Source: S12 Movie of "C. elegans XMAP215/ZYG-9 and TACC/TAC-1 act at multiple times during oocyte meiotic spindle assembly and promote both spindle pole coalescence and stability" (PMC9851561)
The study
The authors use fast-acting temperature-sensitive alleles of zyg-9 (XMAP215) and tac-1 (TACC), two partner proteins that regulate microtubules. They shift living oocytes between 15°C (permissive) and 26°C (restrictive) at chosen stages to test when the proteins are needed as the spindle, which has no centrosomes, is built.

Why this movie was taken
It is one example from the shifts made at the multipolar stage of meiosis I, before a bipolar spindle has formed. A tac-1(or455ts) oocyte, filmed inside the whole worm, was shifted from 15°C to 26°C. Cyan is GFP::ASPM-1, a spindle pole protein; magenta is mCherry::H2B, chromosomes. The orange sphere is an added label for the temperature upshift, not part of the cell. Single panel, 3D Imaris view of a spinning disk confocal stack (1 µm steps, 20 µm deep). Stacks were taken every 10 s; this is a short excerpt with no printed clock. Scale bar 1 µm.

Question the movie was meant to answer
How do the ASPM-1 pole foci behave after TAC-1 is inactivated at this stage?

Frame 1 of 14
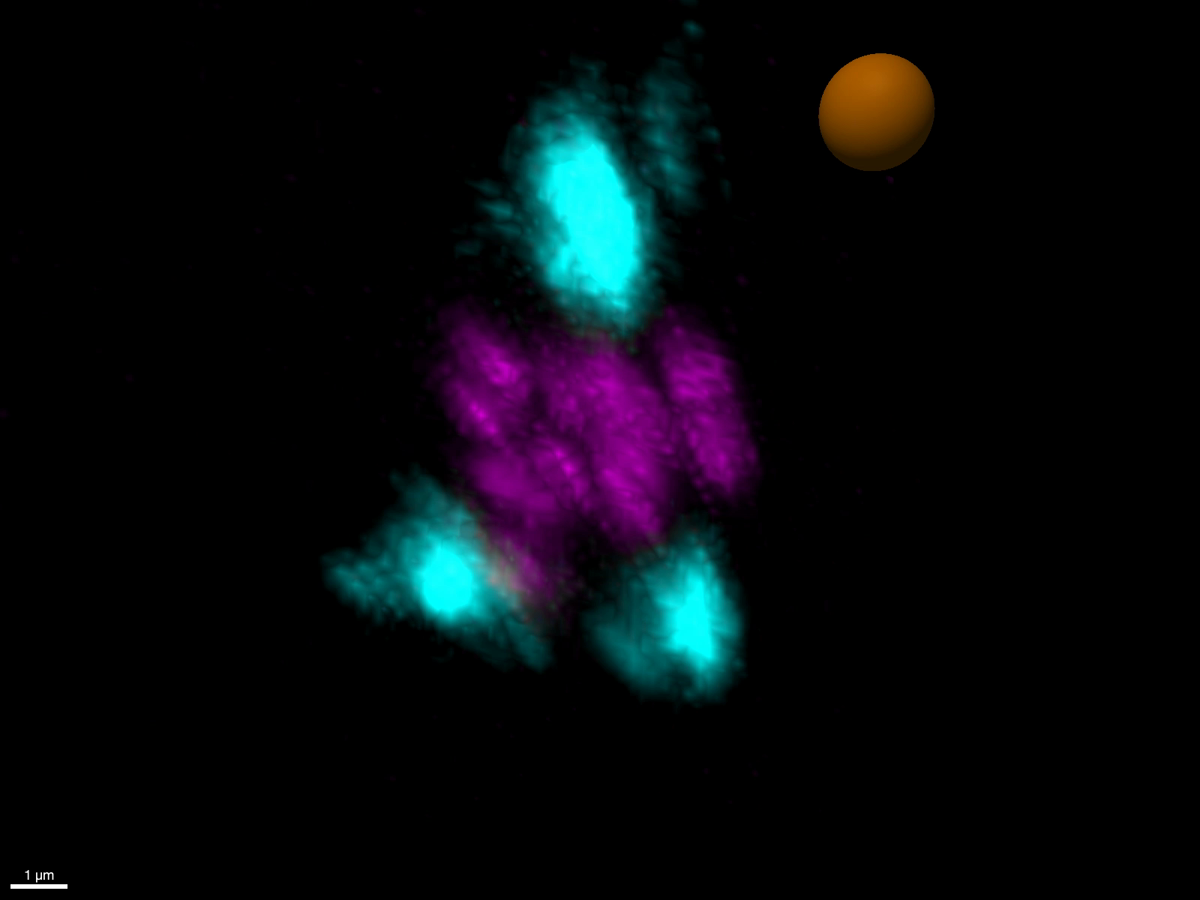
The oocyte is building its meiosis I spindle without centrosomes and has reached a multipolar stage. GFP::ASPM-1 is gathered into three main poles around the chromosomes: one large, elongated pole on one side, with a faint patch beside it, and two smaller ones on the other. The mCherry::H2B-labelled chromosomes lie between them as a cluster of compact, rod-like bodies, probably bivalents (homologue pairs; a C. elegans oocyte has six), though overlap prevents a confident count. They have not yet split into two sets.

In normal oocytes, microtubules assemble around the chromosomes, and ASPM-1, which binds near minus ends with dynein and other partners, marks where those ends are drawn together. Small foci then coalesce until two poles remain. The unequal sizes here suggest that some merging has already happened, with the large pole perhaps formed from several foci. Fainter ASPM-1 spreads out from each bright core, so the poles are probably still loosely organised. The microtubules themselves are unlabelled.

TAC-1 partners with ZYG-9, an XMAP215-family regulator of microtubule dynamics. The upshift marker is already on, so the shift has happened, but the marker does not say how long ago. Some of this arrangement may have been built with TAC-1 active and some while it was failing. The test is whether the three poles can resolve into two and stay coherent.

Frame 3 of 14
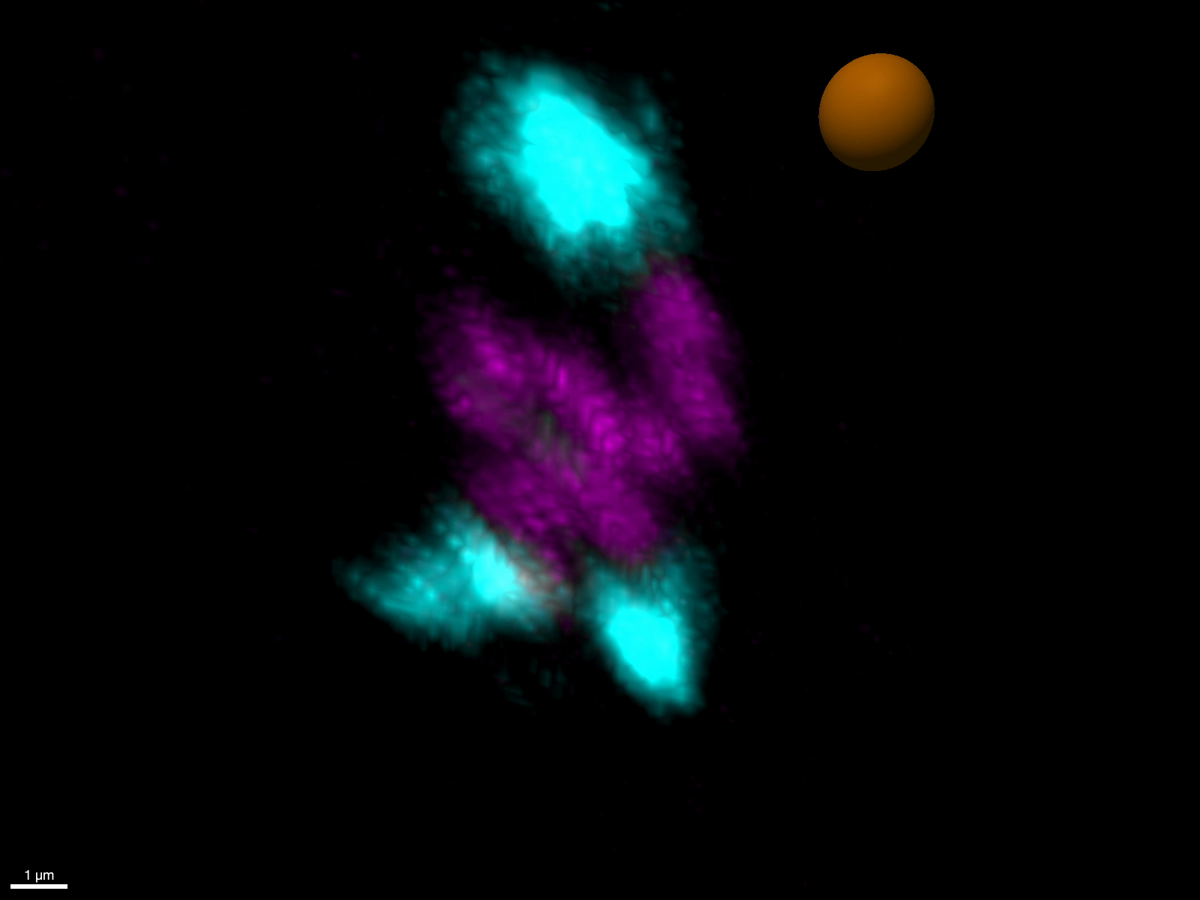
The two smaller poles are drawing together, so coalescence is still going on about 20 s into the excerpt, with the upshift marker on. Their ASPM-1 cores have gone from about 4.5 µm apart to about 3 µm but remain separate, although rotation in the 3D view could account for some of this. Probably dynein and minus-end crosslinkers are sliding neighbouring microtubule bundles together, using TAC-1 that is still active or machinery that does not need it.

The poles are not changing alike. One small pole has kept a compact, bright core, while its neighbour's ASPM-1 has spread into a broader fan with a smaller core. The large pole is wider, and the faint patch beside it is no longer distinct; it may have been absorbed or hidden by the rotation.

The bivalents are shifting too: one lies nearer the large pole while the others sit toward the smaller pair, leaving a gap. This is probably uneven pulling before stable alignment, not homologue separation.

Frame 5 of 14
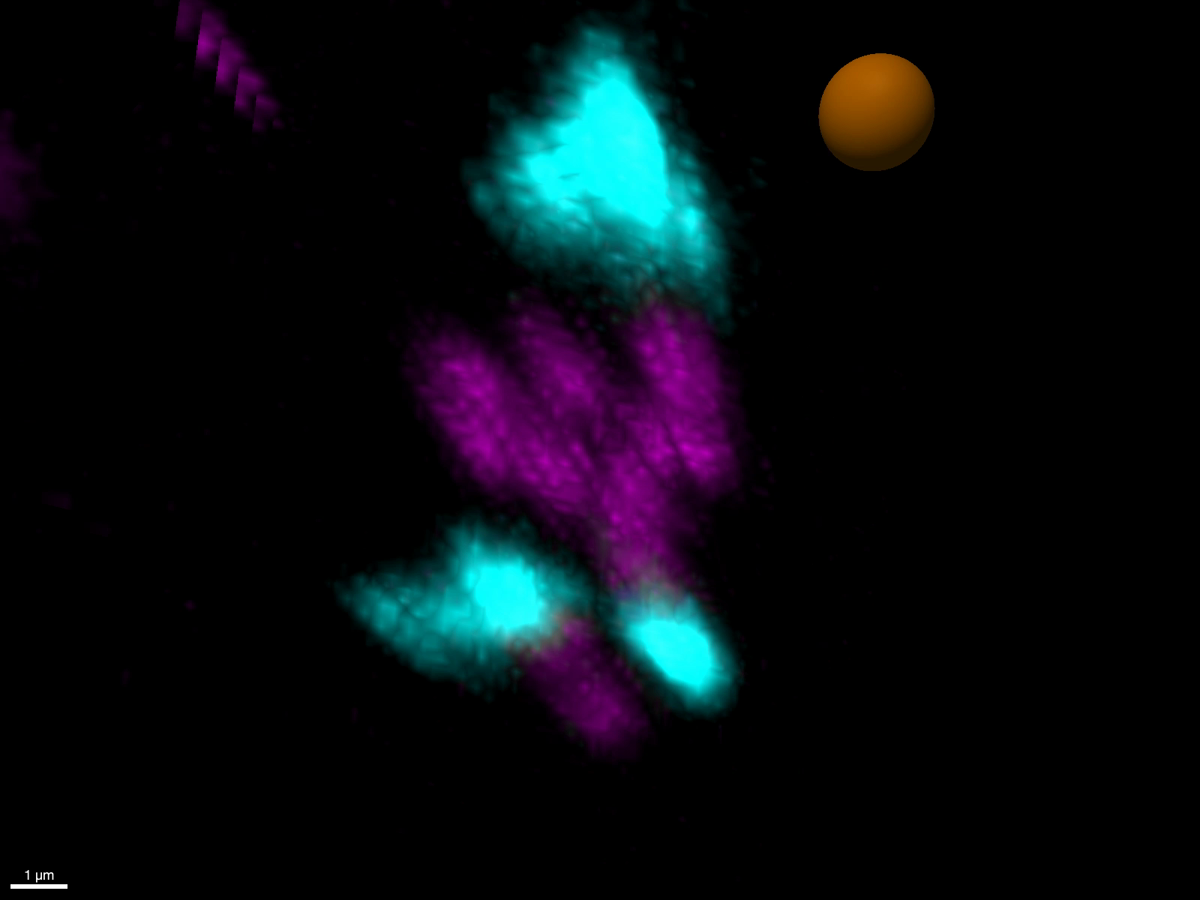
The two smaller poles have stopped converging but are not dispersing: their ASPM-1 cores moved slightly apart, to about 3.5 µm, and are now about 3.2 µm apart. The one whose core had dimmed is compact and bright again with its outer fan intact, so that dimming was temporary or view-dependent rather than a sign of pole loss. Its neighbour has lost some of its diffuse ASPM-1 and tightened, suggesting that minus-end focusing still works locally even though the pair has not merged. The large pole has gained ASPM-1 as well as becoming broader and more angular, while the small pair's combined signal stayed level. It may have gathered more minus ends, or come into a brighter part of the imaged depth.

One bivalent that had been partly hidden behind the fan-bearing pole now appears between and then beyond the two small poles. With three poles, it may be attached to bundles that pull it off the shared axis. The displacement is large for 20 s, so rotation and depth probably exaggerate it. The other bivalents lie roughly in parallel, but an H2B body away from the spindle has the same slant, so this is probably axial blur rather than alignment toward a pole. Slowed merging cannot yet be attributed to TAC-1 loss.

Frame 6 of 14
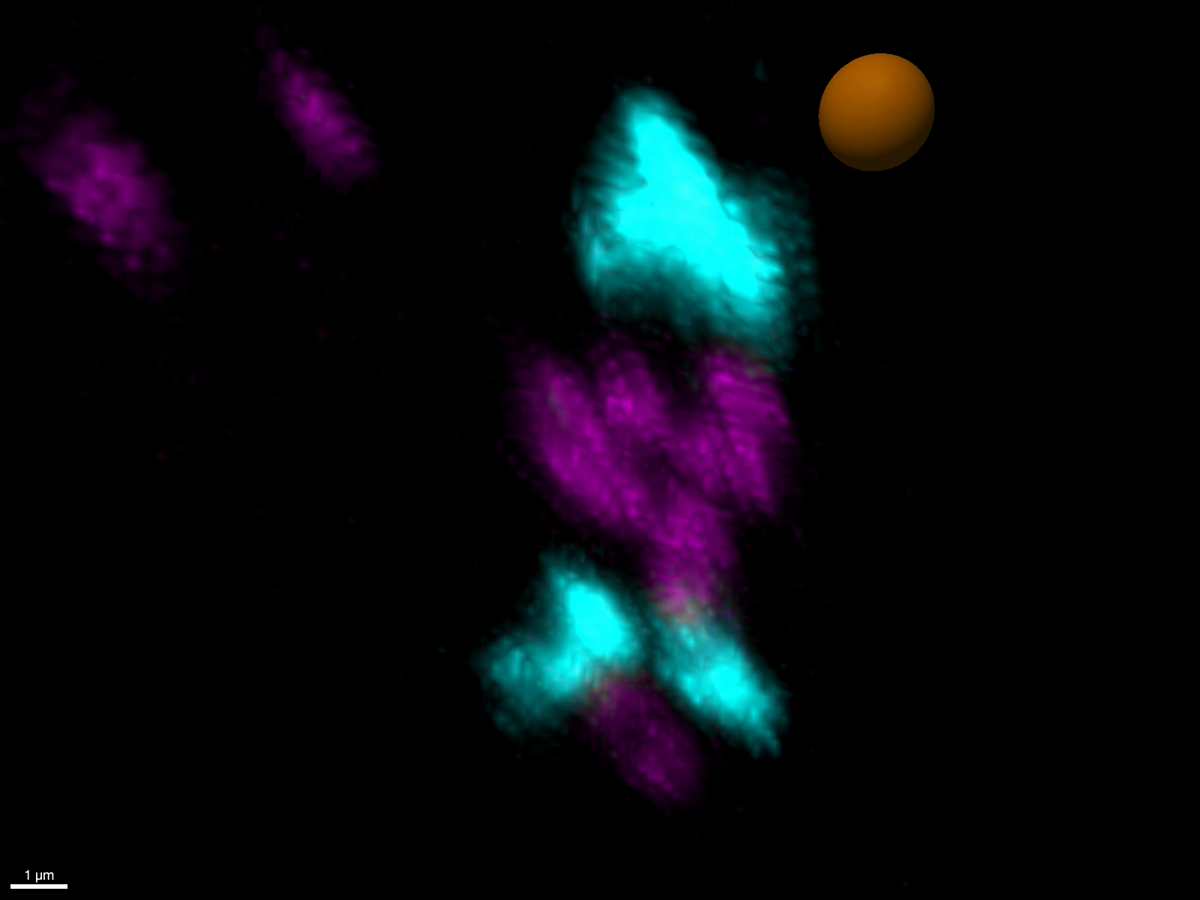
One of the two small poles is starting to come apart. The pole with the fan now has two lobes: its bright core, and a second, almost equally bright lobe beside it that leads into the outer fan, on the side facing the outlying bivalent. Its minus ends may be dividing between two bundles, although the whole spindle shifted in this 10 s step, so a changed view could have exposed an existing gap.

The three-pole arrangement otherwise persists, with the two small poles appearing to draw together again: their ASPM-1 cores are now about 2.6 µm apart. The bivalent array has narrowed by a similar proportion, so rotation of the spindle could explain much of this, and I would not yet call it renewed coalescence. Both bright cores have shrunk, and the other small pole is drawn out with dimmer ASPM-1 around it, perhaps from looser minus-end gathering. The large pole remains bright, its core now more oblique.

The bivalents keep their relative order, including the one beyond the small pair, so that offset looks persistent. Two H2B bodies away from the spindle have moved with it and lack ASPM-1; they may be sperm chromatin, but cannot be identified here.

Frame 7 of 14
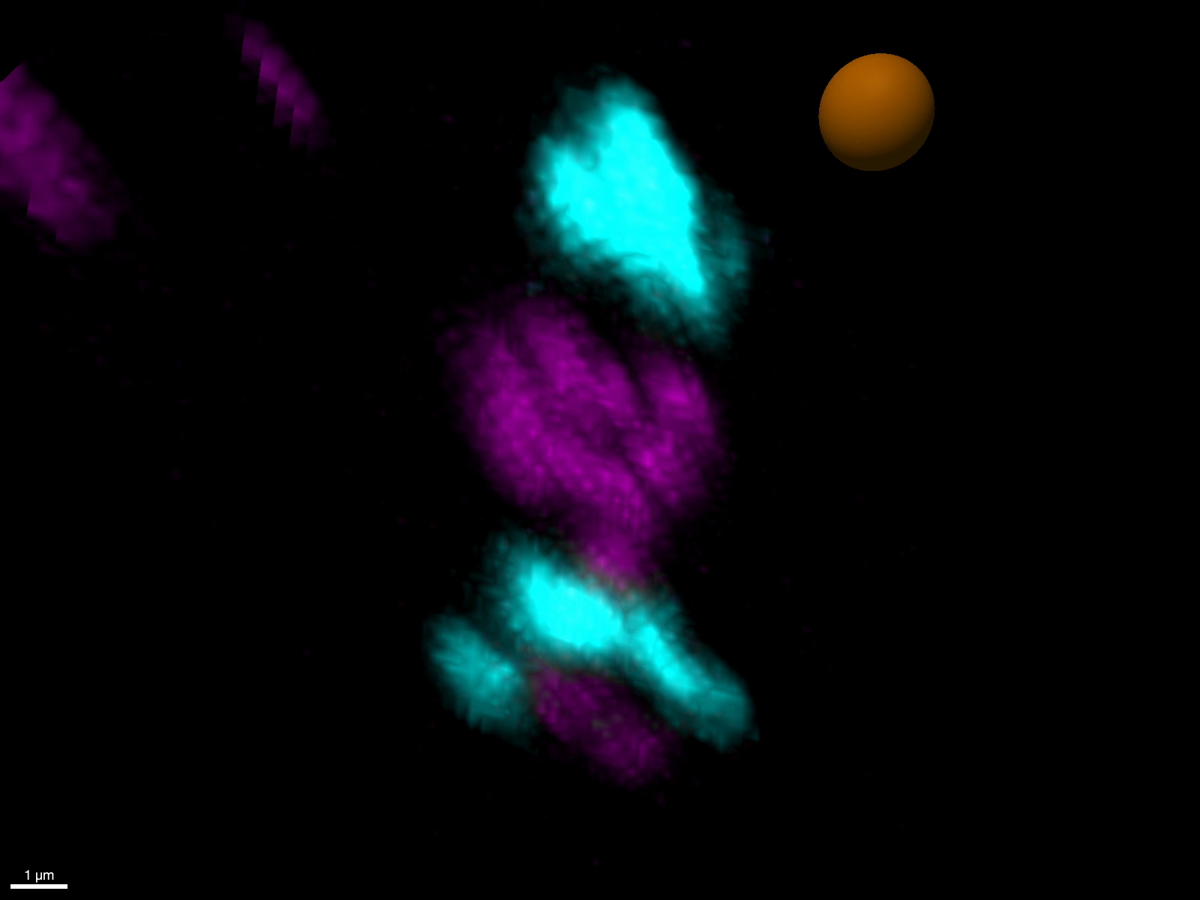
The two small poles are coalescing again, but their pole material is also separating. Their ASPM-1 cores are now about 1.7 µm apart and nearly touching, joined by dimmer signal. The bivalent array has barely narrowed and the distance to the large pole has hardly changed, so this approach is harder to put down to rotation than the last one. Minus-end gathering, probably by dynein, therefore still seems to work between these poles with the upshift marker on.

The core of the fan-bearing pole has grown broader, while its outer fan now sits apart as a weaker ASPM-1 patch with a dark gap between. The patch has hardly moved relative to the core, and the bright lobe that linked them is gone, so the bridging minus ends may have been drawn inward, leaving a bundle behind. A fragmenting pole could look the same, and only persistence would support that.

The large pole's core has become thicker and less drawn out. The bivalents overlap more but remain unsegregated, with one still beyond the small poles.

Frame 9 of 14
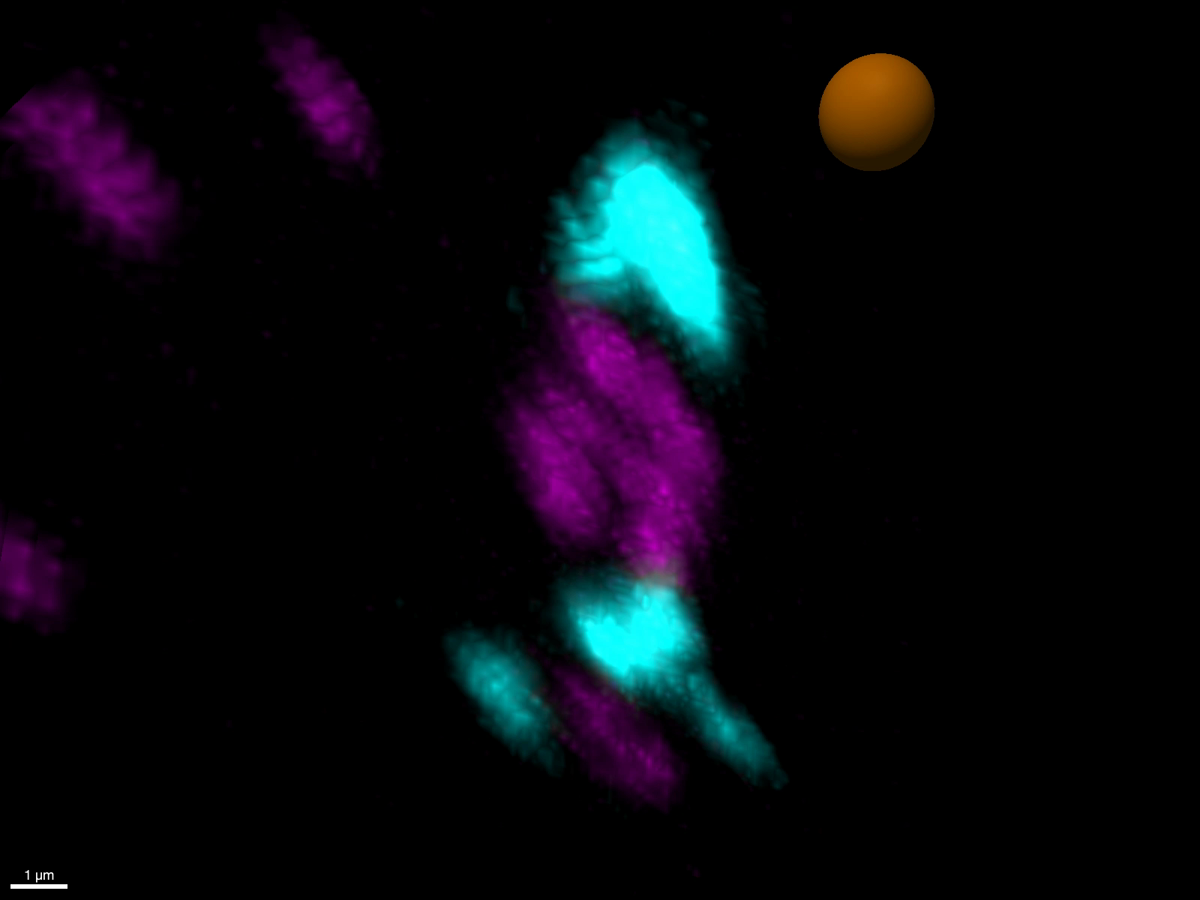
The two small poles have apparently coalesced into one main focus, so the spindle now approaches two dominant poles, although not a clean bipolar state. Their separate ASPM-1 cores gave way first to one core, with the neighbour reduced to a dim tail, and then to a broader, lobed core against the nearest bivalent. Minus-end gathering thus seems to continue with the upshift marker on. However, ASPM-1 signal fell by about a fifth on both sides of the spindle, so transfer into the remaining core is not shown: the neighbour may partly have dimmed, or overlap in this 3D view may exaggerate the merger.

Not all the pole material has joined. The detached ASPM-1 patch brightened for one step and then faded, and its distance from the core has grown from about 1.8 to 2.5 µm, which favours a stable satellite over a brief gap. Patch and tail flank the outlying bivalent, so they may mark bundles on either side of it, perhaps held apart by it. Their drawn-out shapes say less, because distant H2B bodies share a similar slant.

The large pole's core has narrowed, with weaker, streaky ASPM-1 at one edge, perhaps incompletely gathered bundles. The bivalent array has narrowed too, so rotation may contribute. Homologues have not segregated.

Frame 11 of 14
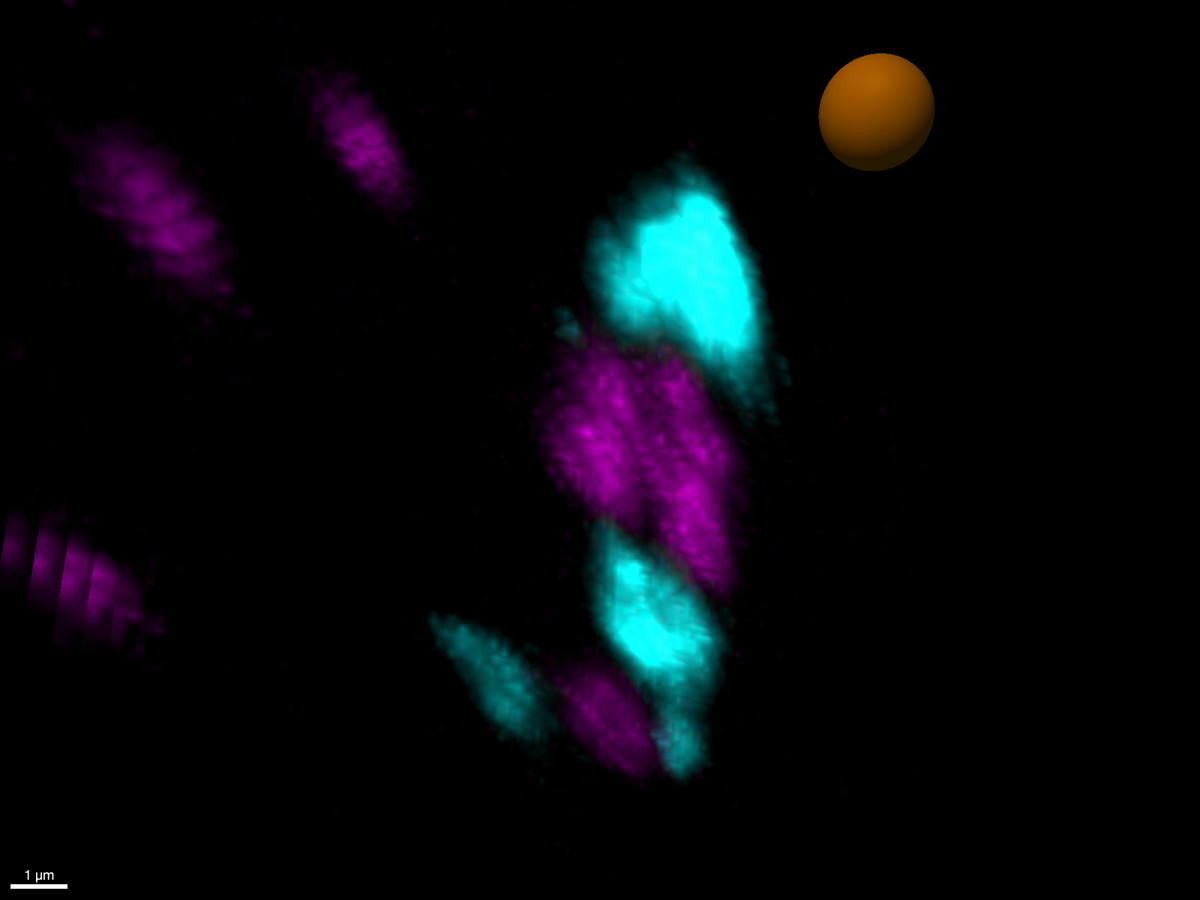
The near-bipolar arrangement is holding but not becoming cleaner. The newly merged pole briefly tightened into one round ASPM-1 core, then drew out, with a second bright lobe reaching toward the bivalents and a dimmer centre. Its bundles are probably still rearranging, or the two former foci are only partly fused. The dim tail has shortened and now sits close against this pole, so minus ends there may still be gathering.

The satellite across the outlying bivalent has not joined. It is now about 3 µm from the core and dimmer, which strengthens the case for a lasting separate patch, though one 10 s step of widening is not proof of fragmentation. The large pole remains bright; its streaky edge disappeared and a dim shoulder returned, so I see no net loss of coherence.

Pole separation and bivalent array both shortened, suggesting rotation rather than collapse. The satellite and the outlying bivalent still share the slant of distant H2B bodies, so axial blur probably sets their direction.

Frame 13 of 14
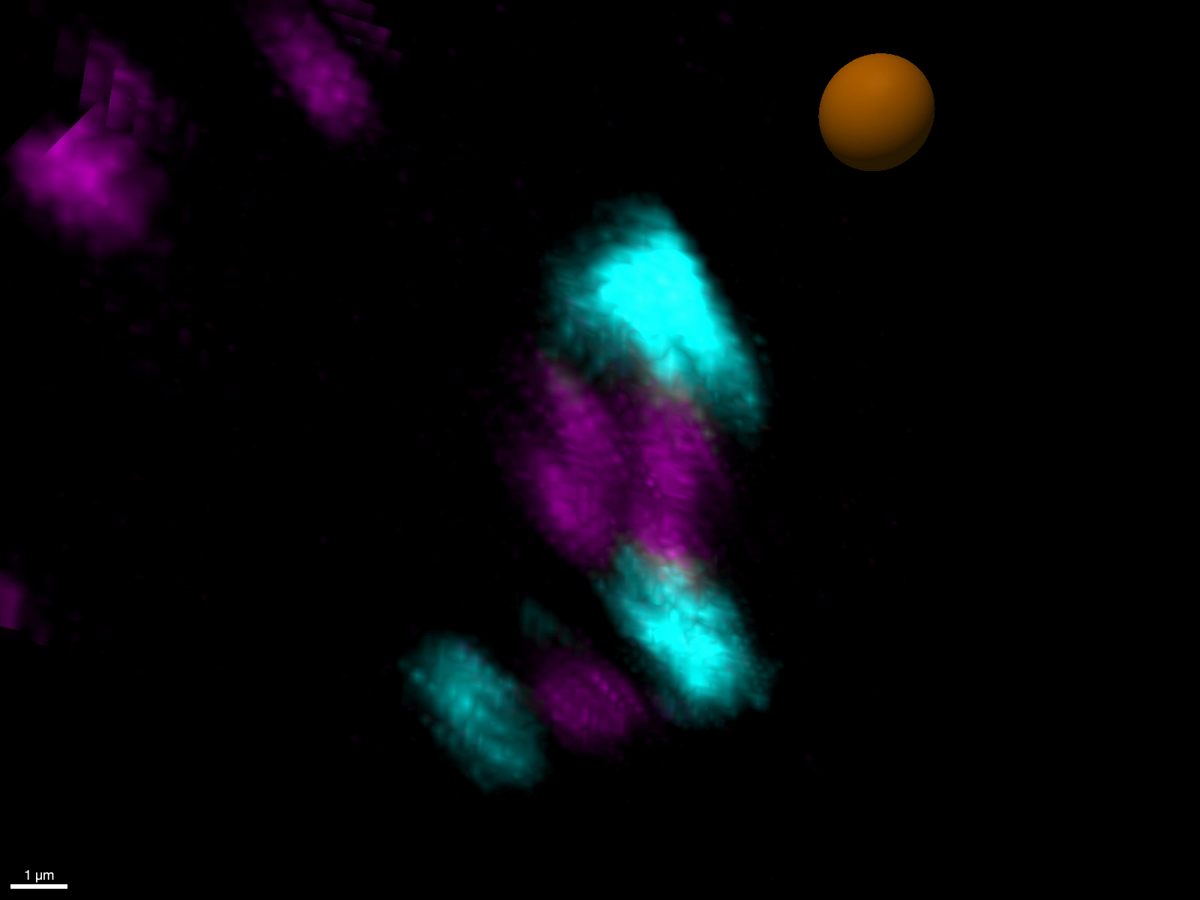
The oocyte has nearly finished fusing its two small poles, but the satellite is now establishing itself as a third pole. The dim tail shortened and then was no longer distinct from the merged pole, whose ASPM-1 lobes became one elongated focus. The last of its minus ends were probably gathered in, although a changed view could hide a remnant.

The satellite went the other way: it broadened and brightened, so the dimming I noted earlier was not the start of its loss. It held about 3 µm from the merged core, then stood about 4 µm away in the final 10 s, with the outlying bivalent still between them. Its bundles may be anchored to that bivalent and unable to join the main axis. The spindle shifted in this step, so tilt may exaggerate the gap.

The large pole's bright core shrank within a broader ASPM-1 fringe, perhaps from looser focusing, but the image is softer too. Large-to-merged pole spacing stayed near 6 µm, and homologues remain unsegregated. Coalescence and incomplete pole resolution thus coexist after the upshift; without a control, TAC-1 loss remains only a possible cause.

